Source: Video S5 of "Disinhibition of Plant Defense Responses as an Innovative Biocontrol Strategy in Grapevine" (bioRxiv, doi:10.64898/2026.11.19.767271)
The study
The authors test sodium butyrate (NaBut, a histone deacetylase inhibitor) and Belvine, a commercial yeast-extract plant defense inducer, on grapevine and its pathogens, including Plasmopara viticola, the oomycete that causes downy mildew.

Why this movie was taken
It belongs to a set testing whether the treatments act directly on the pathogen, with no plant present. Sporangia from grapevine leaves were left in water for 1-2 h to release zoospores, and treatment was then added. The supplementary list gives Video S5 as NaBut at 10 mM final concentration; other videos show an untreated control, lower NaBut doses, and Belvine with or without NaBut. The file's match to this condition rests on its caption number only; no label is printed. A sample was loaded into a Malassez counting chamber, whose grid squares were used for counting, 2 min after treatment. Low-magnification light microscopy, single panel; no fluorescent marker is described. Recordings are stated to last 1 min; no clock or scale bar is visible in the frames supplied, and the frame interval is not given.

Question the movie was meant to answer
Do the zoospores move under this treatment, and how many enter a grid square per minute?

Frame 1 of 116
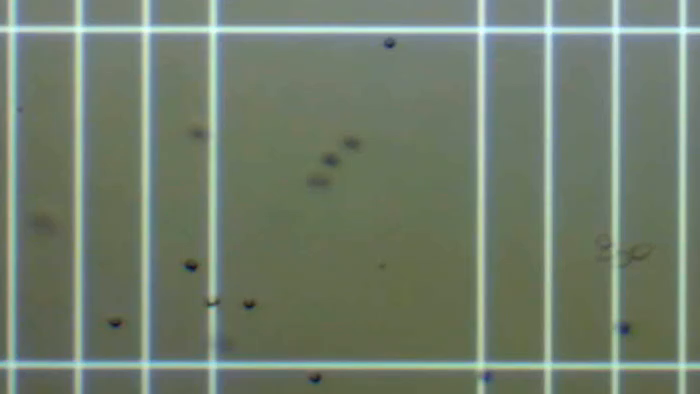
The system is a suspension of *Plasmopara viticola*, the oomycete behind downy mildew, with no grapevine present. In water, its sporangia divide their contents into wall-less zoospores that swim with two flagella. On a leaf, zoospores normally gather at stomata, shed or retract the flagella, build a wall (encyst) and germinate. Blocking swimming would therefore break the route to infection. Here NaBut, listed as 10 mM, has acted for at least about 2 min, and the test is whether the cells still swim across the counting square.

The population appears to contain both released spores and spent sporangia. Taking standard Malassez dimensions (200 by 250 µm rectangles), the compact dark bodies are about 10 µm across, fitting zoospores or cysts. The pale, hollow outlines clustered to one side are somewhat larger and are probably emptied sporangia, suggesting that release preceded this recording. Several sharply defined cells lie near the grid's focal plane and may have settled; others are blurred, either through depth or because they are swimming. The three blurred bodies in a row could be separate cells or successive images of one moving cell. Flagella are not resolved, so one frame cannot separate live swimmers from stopped, encysted or dead cells; displacement in later frames must decide.

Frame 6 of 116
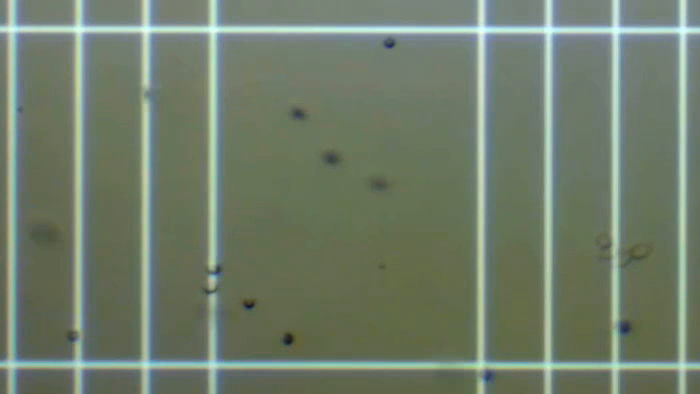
Some zoospores are still swimming about 2 min into treatment, so the listed 10 mM NaBut has not abolished motility here. The blurred row proves to be three separate cells: the upper and lower ones travel roughly 45 µm in nearly opposite directions while the middle one stays put. Other cells head away from the central square, reach its side line, or cross its lower border to enter it. These divergent paths, past stationary neighbours, fit flagellar propulsion far better than shared flow or Brownian motion. The earlier suggestion that sharply defined cells may have settled fails for several, which also move.

Movers average about 7-11 µm per frame but unevenly, with single steps up to 13-16 µm, mostly along smooth paths. If the frames span the stated minute evenly, that average is only about 14-20 µm/s, slow beside the up to 250 µm/s reported for *Phytophthora* zoospores (PMC7718214), but this timing is unconfirmed. Stationary cells could be encysted, immobilised or dead; only comparison with the untreated control can attribute them to NaBut.

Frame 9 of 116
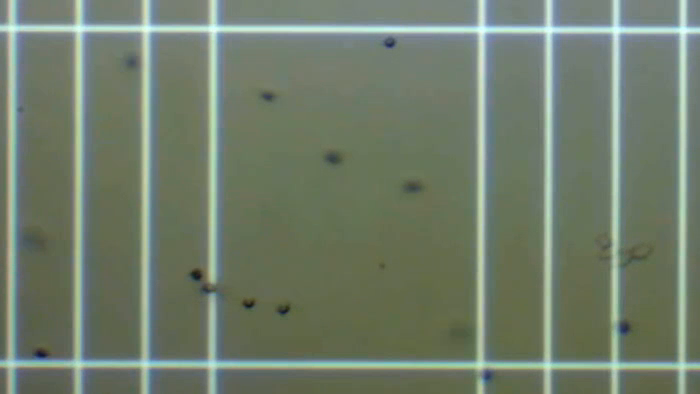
Several *P. viticola* zoospores keep swimming, so their flagella are evidently still working at this point in the listed 10 mM NaBut. The outer two cells of the blurred trio each travel about 25 µm further apart, and other swimmers cover 23-29 µm on different headings. One has passed well inside the lower border of the counting square, and an out-of-focus swimmer crosses that border behind it, a second entry from below at another depth. One of the pair at the side line has left it.

The swimmers share a short step followed by a much longer one of roughly 11-15 µm. Cells on separate paths are unlikely to pause together, so uneven frame timing is the likelier cause, which makes single-step speeds unreliable.

The middle cell of the trio and several others still hold position amid these swimmers. Such steady cells have probably encysted or stuck to a chamber surface, though drug-immobilised or dead cells would look the same.

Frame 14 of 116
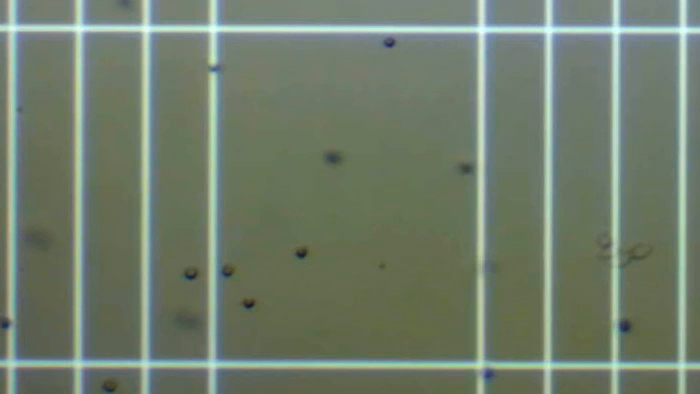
*P. viticola* zoospores keep swimming, and they now exchange across the counting square's borders. One cell at the side line crosses slowly into the square (about 17-19 µm), while the out-of-focus swimmer that had just entered from below clips the lower corner of the square and reaches the opposite line on its way out. The trio's outer cells, about 42-45 µm further on, approach opposite sides. An entry count therefore reflects traffic, including possible returns, rather than the number of distinct cells.

Swimming varies between cells. The zoospore climbing away from a stationary neighbour starts with small steps, then bends its path and lengthens them, though the trio's outer cells had already taken their longest step. Uneven frame timing cannot explain that mismatch, so this cell probably turned or changed depth before speeding up. Whether NaBut contributes needs the control.

The trio's middle cell and others, both sharp and blurred, scarcely shift, arguing against bulk flow fast enough to carry the swimmers. The cell left outside the side line shifts only about 4 µm, so it is not clearly swimming.

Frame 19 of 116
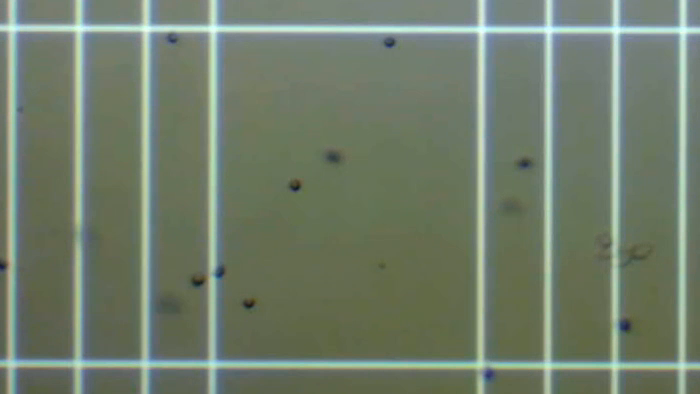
*P. viticola* zoospores keep swimming with no sign of slowing. Both outer cells of the trio leave the counting square through opposite sides, covering about 40-45 µm, as they did over the previous five frames. The cell climbing past its stationary neighbour now travels about 50 µm, matching them, so its earlier slow stretch was temporary, as a turn would be, rather than progressive loss of motility. Step lengths still rise and fall together among these swimmers, supporting uneven frame timing.

The pair at the side line behaves differently. The outer cell advances, then hooks back, while its neighbour curves back onto the line it had crossed; my doubt that the outer one was swimming now looks wrong. Their arcs bend in opposite directions, fitting active turning by working flagella, although contact with the chamber surface or some flagellar impairment could also cause such tight paths. This makes a repeat crossing by one cell a real risk for the entry count.

The trio's middle cell and several others remain fixed.

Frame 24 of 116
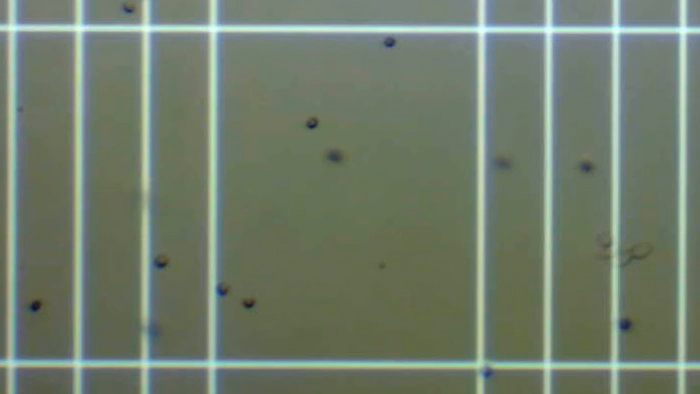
*P. viticola* zoospores keep swimming, and one of the pair at the side line shows that a tight turn can give way to full-speed travel. That cell barely moves while other swimmers make a long step, then covers about 27 µm of its 31 µm displacement in the last two steps, heading away from the square. Uneven timing cannot explain this, so its slow arc was a temporary turn or brief surface contact rather than lasting flagellar failure. In *Phytophthora*, zoospores turn by slowing and briefly stopping the rear flagellum while the front one swings the body round (PMC9068220); something similar is probable here, though flagella are unresolved.

Its neighbour remains slow, moving only about 14 µm along the line and ending just inside, so the repeat entry I worried about has not happened. It could be turning, touching the glass or weakening.

The trio's outer cells and the climbing cell, now past the trio's fixed middle member, each cover 40-48 µm, so the fast swimmers show no decline. The stationary cells stay put, and no new entry into the square is clear.

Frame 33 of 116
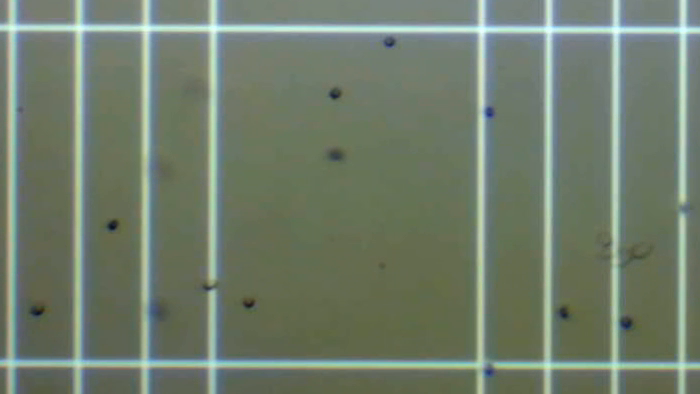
*P. viticola* zoospores remain motile in the listed 10 mM NaBut, but individual cells now diverge in speed. The cell that left the square after its tight turn travels about 100 µm, while another swimmer passes it on a nearly opposite heading and covers about 83 µm. Neither is visibly deflected. New swimmers also enter the field from above and below.

The climbing zoospore, by contrast, advances only about 28 µm in nine frames after 40-50 µm in each previous five, so my note that fast swimmers showed no decline no longer holds for this cell. It stays sharp as its path bends, making a depth change an unlikely explanation; a turn, glass contact or weakening flagella remain possible.

The slow cell at the side line first edges inward, then hooks back onto the line, largely outside. In other oomycetes, tight circling can precede encystment, but this cell is still moving. The blurred swimmer that earlier clipped the square and left through the opposite side has turned back: it sharpens as it returns to that line, apparently changing depth, without clearly entering. The trio's middle cell and other fixed cells stay put.

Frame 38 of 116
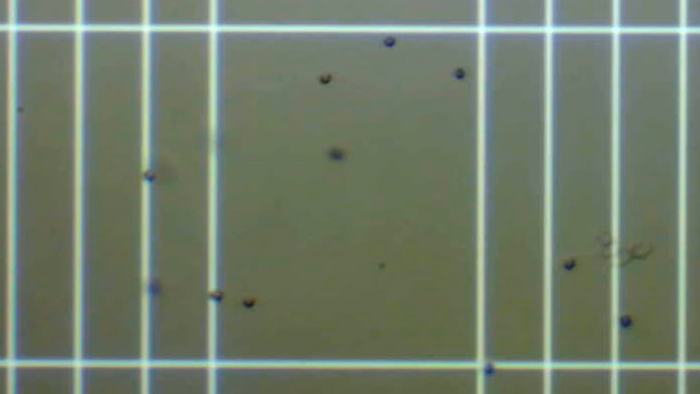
The zoospore poised at the far side line swims into the counting square, covering about 36 µm net. *P. viticola* therefore still produces countable traffic in the listed 10 mM NaBut, but this is a repeat: it is the formerly blurred cell that had already crossed the lower border and left. Another swimmer outside the opposite side covers about 46 µm toward the square, and one beside the empty sporangia follows a smooth 36 µm arc. The cell that earlier escaped its tight turn swims out of view.

The climbing zoospore explains much of its recent slowness: it runs sideways, then hooks round and climbs again, tracing about 25 µm for only 13 µm net. That favours active reorientation over failing flagella, though glass contact could still contribute.

The slow cell at the near side line creeps roughly 10 µm and straddles the line again, now mostly inside. The repeat crossing I thought had not happened therefore may now count as one. It barely moves during the others' longest step, so it is genuinely slow, perhaps surface-bound or nearing encystment. The fixed cells remain put.

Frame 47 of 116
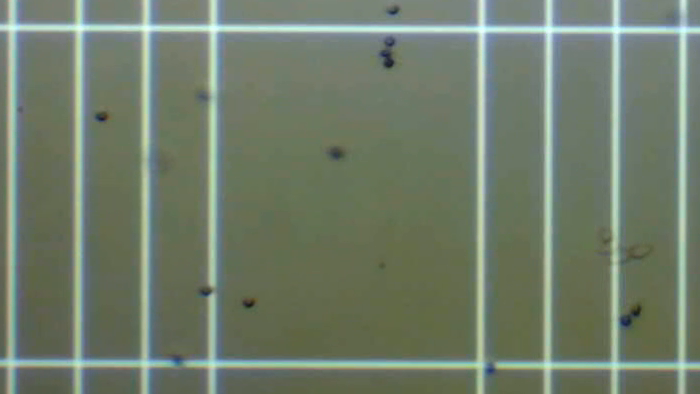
*P. viticola* zoospores keep swimming and trading places across the counting-square border. The recent entrant curves toward the upper line and meets a newcomer there. They overlap, then one continues out while the other heads in; smooth crossing paths are likeliest, but a mutual rebound cannot be excluded. The former climbing cell reaches the same line, hooks back and swims about 45 µm, so its slow phase was a turn, not lasting impairment. It and the newcomer finish beside a fixed cell.

Beside the empty sporangia, another swimmer also arcs up to a fixed cell. Oomycete zoospores can aggregate, and surfaces can trap them, but these meetings may be chance; only lasting contact would show attachment.

The slow cell loops inward and back outside the side line, making the repeat-count problem real. Three separate swimmers each cover about 57-60 µm, less than the 83-100 µm seen over nine earlier frames. Such similar values could reflect uneven timing as easily as collective slowing under NaBut.

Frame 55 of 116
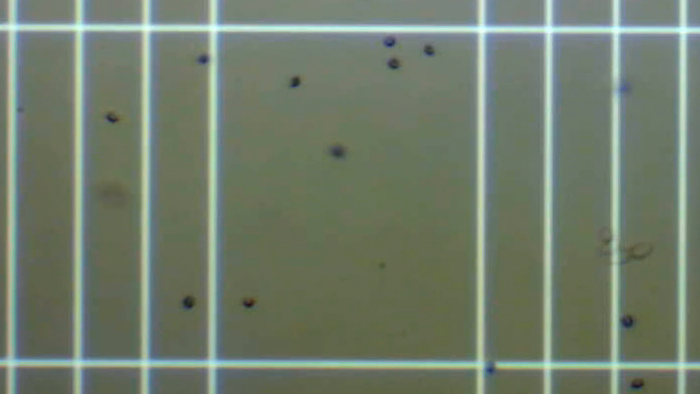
Most of the meetings seen last time prove to be passing contacts, so *P. viticola* zoospores keep swimming in the listed 10 mM NaBut. Below the empty sporangia, one leaves its fixed neighbour immediately and arcs about 55 µm away. Of the two beside the fixed cell near the square's upper line, one swims off about 70 µm. The other lingers in a tight, slow path, then shifts about 10 µm in the last step, so it is not yet firmly attached; it may be turning, held near the glass or approaching encystment.

The cell that had passed above that line dawdles, then accelerates back into the square, about 41 µm net. If the earlier encounter was a crossing, it is probably the same cell now counted a third time.

Across the side line, another zoospore reverses, tracing nearly 50 µm for about 9 µm net, so net displacement underestimates motility. The slow line-crosser creeps 15 µm outward. Blurred swimmers travel about 40-70 µm, showing activity at other depths, while the fixed cells stay put.

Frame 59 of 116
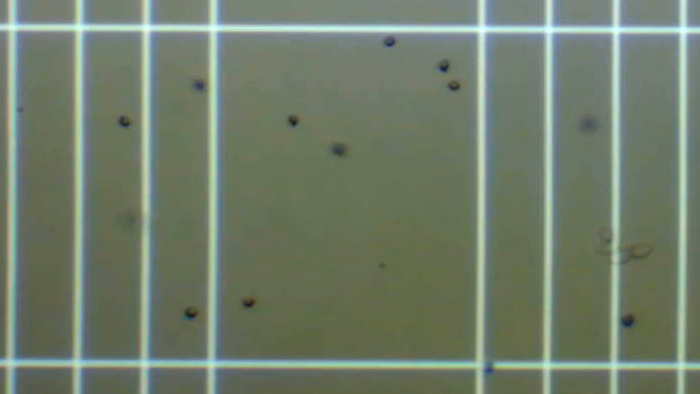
The zoospore that lingered beside the fixed cell near the square's upper line resumes swimming, covering about 37 µm. Its pause was therefore reversible, probably a turn or brief surface contact, and my suggestion that it might be approaching encystment now looks unlikely. The re-entrant cell also curves deeper into the square, about 32 µm. Their gap narrows from about 28 to 15 µm without visible contact, then they travel roughly side by side. This could be attraction or flow coupling, but chance convergence is enough to explain it.

Another swimmer descends about 29 µm past the trio's fixed middle cell, and blurred cells move 22-37 µm, so *P. viticola* flagella still work at several depths in the listed 10 mM NaBut. Outside the side line, one cell stops advancing and turns back during the others' long last step, a genuine change in its swimming. The slow line-crosser creeps about 8 µm and stays outside. No new entry occurs, although motility persists, so a low entry count need not mean immobility.

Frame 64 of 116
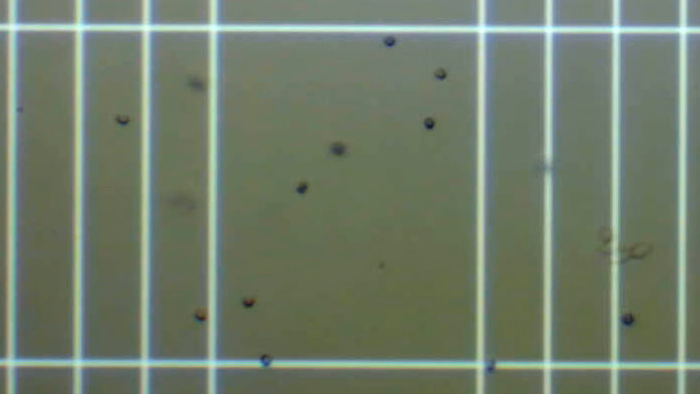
Most free-swimming *P. viticola* zoospores keep their pace in the listed 10 mM NaBut. One descends about 51 µm past the trio's fixed middle cell, and two blurred swimmers cover 42-45 µm. Comparable five-frame distances early on were 40-50 µm, so the collective slowing I raised as possible is not supported.

The pair near the upper line separates: one cell arcs round its slower neighbour and swims about 44 µm away, while the other barely moves before heading off the opposite way. Their earlier side-by-side travel was therefore probably chance proximity, without stable attraction or attachment.

A newcomer swims up about 26 µm from below and now straddles the lower border, an entry not yet complete. Outside the side line, two cells remain slow: the repeat crosser creeps about 7 µm back toward the line, and another turns through a tight path of about 14 µm, ending near its start. Surface contact, early encystment or flagellar impairment could explain them; only the control can implicate NaBut.

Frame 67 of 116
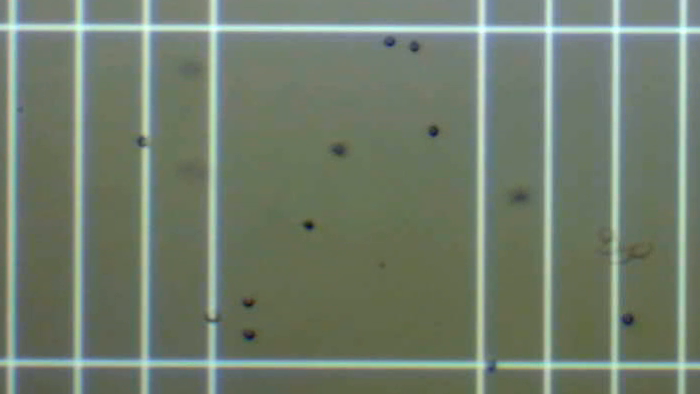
*P. viticola* zoospores still swim and enter the counting square in the listed 10 mM NaBut. The newcomer at the lower border completes its entry, covering about 23 µm in even steps and ending some 24 µm from a fixed cell. The slow repeat crosser creeps about 9 µm back onto the side line, so another crossing, possibly a further repeat count, is under way.

The cell that had been turning tightly outside that line resumes smooth travel, about 22 µm toward the square. Its slowing was therefore reversible, making early encystment or lasting flagellar damage less likely for this cell.

The separated pair now behave oppositely. One covers about 28 µm with lengthening steps toward the fixed cell at the upper line, while the other moves about 9 µm, stalls and starts back. The descending swimmer also shortens its last step as it veers. Since their neighbours keep pace, these pauses are probably individual turns or glass contact, not collective slowing. A blurred swimmer sharpens over about 29 µm as it nears the opposite side line, evidently changing depth.

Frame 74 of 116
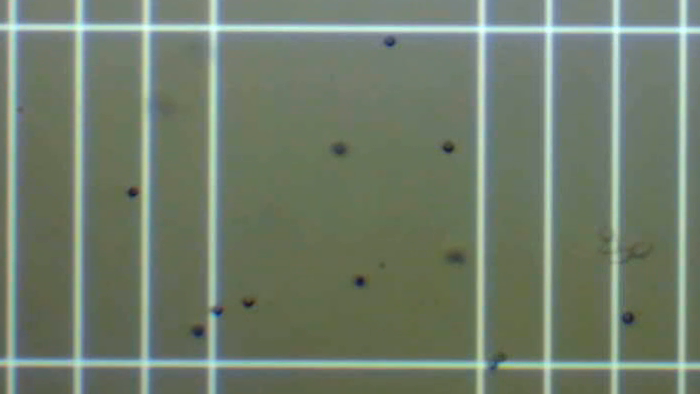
*P. viticola* zoospores still swim, turn and cross the counting square's borders in the listed 10 mM NaBut. The recent entrant from below arcs past its fixed neighbour, overlaps the slow line-crosser without sticking, and leaves through the side line, about 39 µm away. The line-crosser shifts only about 6 µm, so that encounter neither dragged nor freed it.

Two pauses prove reversible. The descending swimmer halts briefly, then covers about 57 µm; the sluggish member of the former pair climbs, stalls, then turns back down for about 25 µm. Both support individual turning or brief glass contact over lasting flagellar failure. Its faster former partner passes the fixed cell at the upper line and exits, again without attaching.

A blurred swimmer travels about 66 µm and enters through the opposite side, adding a count from another depth. The cell that had been approaching the near side instead veers away. A newcomer meets the fixed cell at the lower corner; attachment cannot yet be judged.

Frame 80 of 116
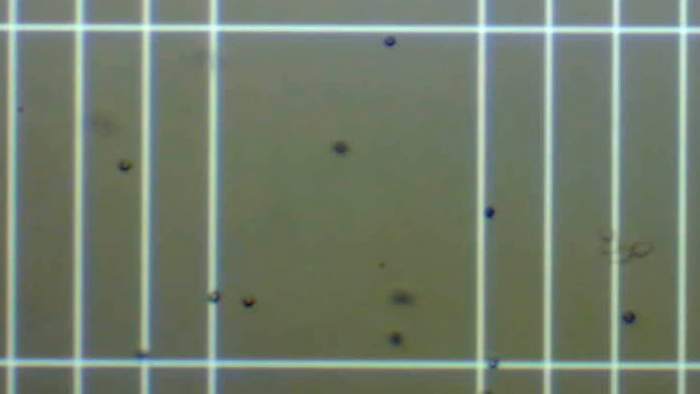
*P. viticola* zoospores keep swimming in the listed 10 mM NaBut, and a formerly sluggish cell is now among the fastest. The one that had stalled and turned back down arcs about 58 µm and leaves the counting square on the empty-sporangia side. Its slow phase was therefore fully reversible, which argues against progressive flagellar failure in this cell.

The newcomer at the lower corner skirts its fixed neighbour and swims off, so that meeting was a passing contact rather than attachment. The descending swimmer blurs over about 51 µm as it changes depth, and the recent blurred entrant covers a similar distance. Across the near side line, others travel 45-48 µm, keeping roughly the early pace.

Two cells remain slower: one climbs about 21 µm outside that line, while the repeat crosser shifts about 10 µm and still straddles it. No clear new entry occurs, although most tracked swimmers stay active, so the entry count samples traffic rather than viability. The fixed cells stay put.

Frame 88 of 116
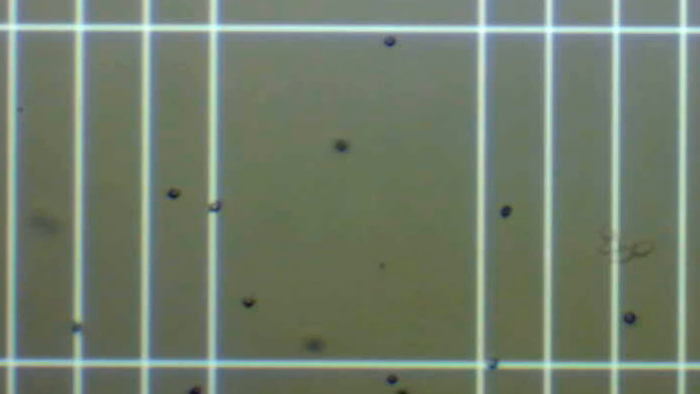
The slowest tracked *P. viticola* zoospore regains near-normal swimming in the listed 10 mM NaBut. The repeat line-crosser climbs about 68 µm along the side line, mostly in steady steps of about 10 µm. It leans into the square and then back onto the line, another ambiguous count. My suggestion that it was nearing encystment or weakening now looks wrong; a reversible glass contact or prolonged turning is likelier.

Slowing instead appears in other cells. The swimmer that left on the empty-sporangia side slows and doubles back beside the line, then jumps about 13 µm away. Outside the near side line, another arcs about 42 µm toward the square and stalls in the last step. A third exits across the lower border, sharpens, then barely moves, perhaps at the glass; whether it attaches is undecided.

Meanwhile blurred swimmers cover about 75-87 µm, so these slowdowns are individual rather than collective. No clear new entry occurs, and the fixed cells stay put.

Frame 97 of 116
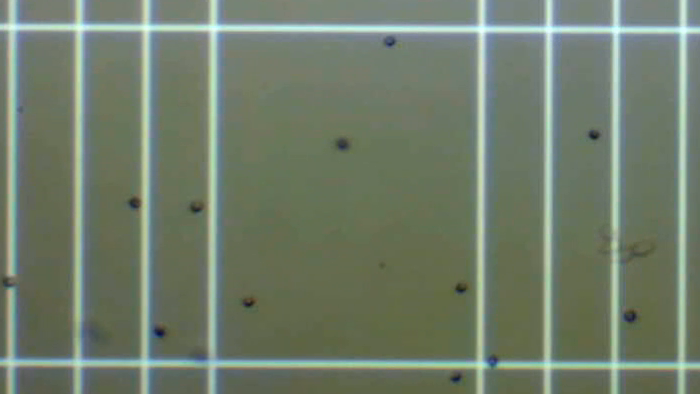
Fast-swimming *P. viticola* zoospores show no clear loss of pace in the listed 10 mM NaBut. Two blurred swimmers, a clear new entrant through the lower border and the cell that had doubled back beside the far side line each cover about 86-91 µm. Over nine earlier frames the fast swimmers covered 83-100 µm, though uneven timing limits the comparison. One blurred swimmer leaves the counting square near a lower corner, so entry and exit continue together.

Slowing again proves reversible in some cells but appears in others. The repeat line-crosser swims about 10 µm into the square, slows, turns and leaves, so it could be counted yet again. The cell that stalled outside that line swims away about 30 µm, then creeps back only a few micrometres. Below the lower border, the halted cell probably slips out of view, while an apparent newcomer settles into small movements near the fixed corner cell. Turning or glass contact still fits best, but early encystment of these slow cells remains possible. The long-fixed cells stay put.

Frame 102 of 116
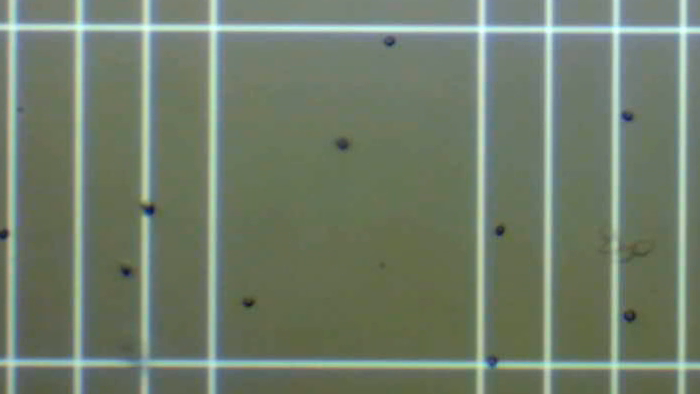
Two *P. viticola* zoospores swim toward each other outside the near side line, each slowed or turning in recent notes, and meet. They appear to stay together for the last three frames. Both look sharp, so they are at similar depth, and the pair changes orientation while drifting about 9 µm outward, which suggests that at least one still beats its flagella. Earlier meetings in this movie were passing contacts; this could be brief adhesion, the start of aggregation (known in other oomycetes) or a collision still unresolved. Only their staying joined or parting will tell.

Elsewhere the listed 10 mM NaBut still permits full swimming. One zoospore climbs about 51 µm nearby, and another leaves the counting square on the empty-sporangia side, covering about 52 µm. The cell making small movements near the lower corner swims out of view, so my suggestion of early encystment looks unlikely for it. A cell above the empty sporangia moves more slowly, about 28 µm. No new entry is clear, and the fixed cells stay put.

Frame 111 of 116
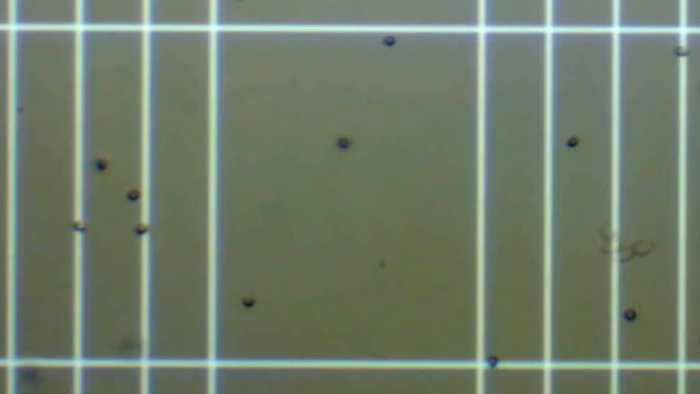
The joined pair of *P. viticola* zoospores outside the near side line comes apart, so last time's contact was brief and not lasting adhesion or the start of aggregation. They touch for two more frames, then stand about 18 µm apart, widening to about 27 µm. One hooks outward and back and the other curls down the grid line. Both are slow but turning, so each probably still has working flagella; glass contact may contribute.

A third zoospore climbs about 80 µm past the pair, coming within roughly 13 µm of one without sticking. Another, which had entered the square from below much earlier, left through the near side line and swum to the edge of view, turns and arcs back inward about 55 µm. Several cells in one area thus still disperse independently, and swimmers that leave can return to be counted again. On the empty-sporangia side, two others cover about 85 and 63 µm, so swimming persists near the end of the recording in the listed 10 mM NaBut.

No zoospore enters the counting square, which now holds only fixed cells: a low count despite active neighbours.

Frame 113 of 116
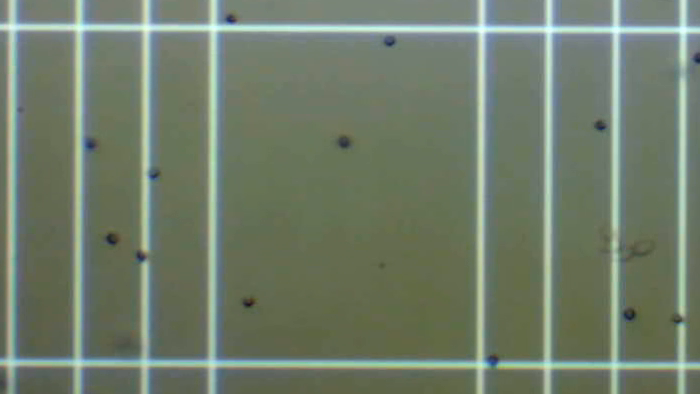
The two *P. viticola* zoospores that parted outside the near side line now swim fully apart in the listed 10 mM NaBut, so their contact left neither stuck nor stopped. One climbs about 23 µm across a grid line toward the counting square, the other descends about 20 µm along that line, and their gap widens from roughly 26 to 63 µm. That pace matches neighbouring swimmers, so the slowness I noted in both was reversible, probably from turning or glass contact.

The cell that arced inward covers another 27 µm and closes to about 25 µm from the descending one; chance convergence is enough to explain this. Most swimmers take a shorter second step, as uneven timing would produce, but the climbing member of the pair does not, so it has probably sped up.

New swimmers appear just above the square and beyond the empty sporangia. None has entered the square, where the fixed cells remain.

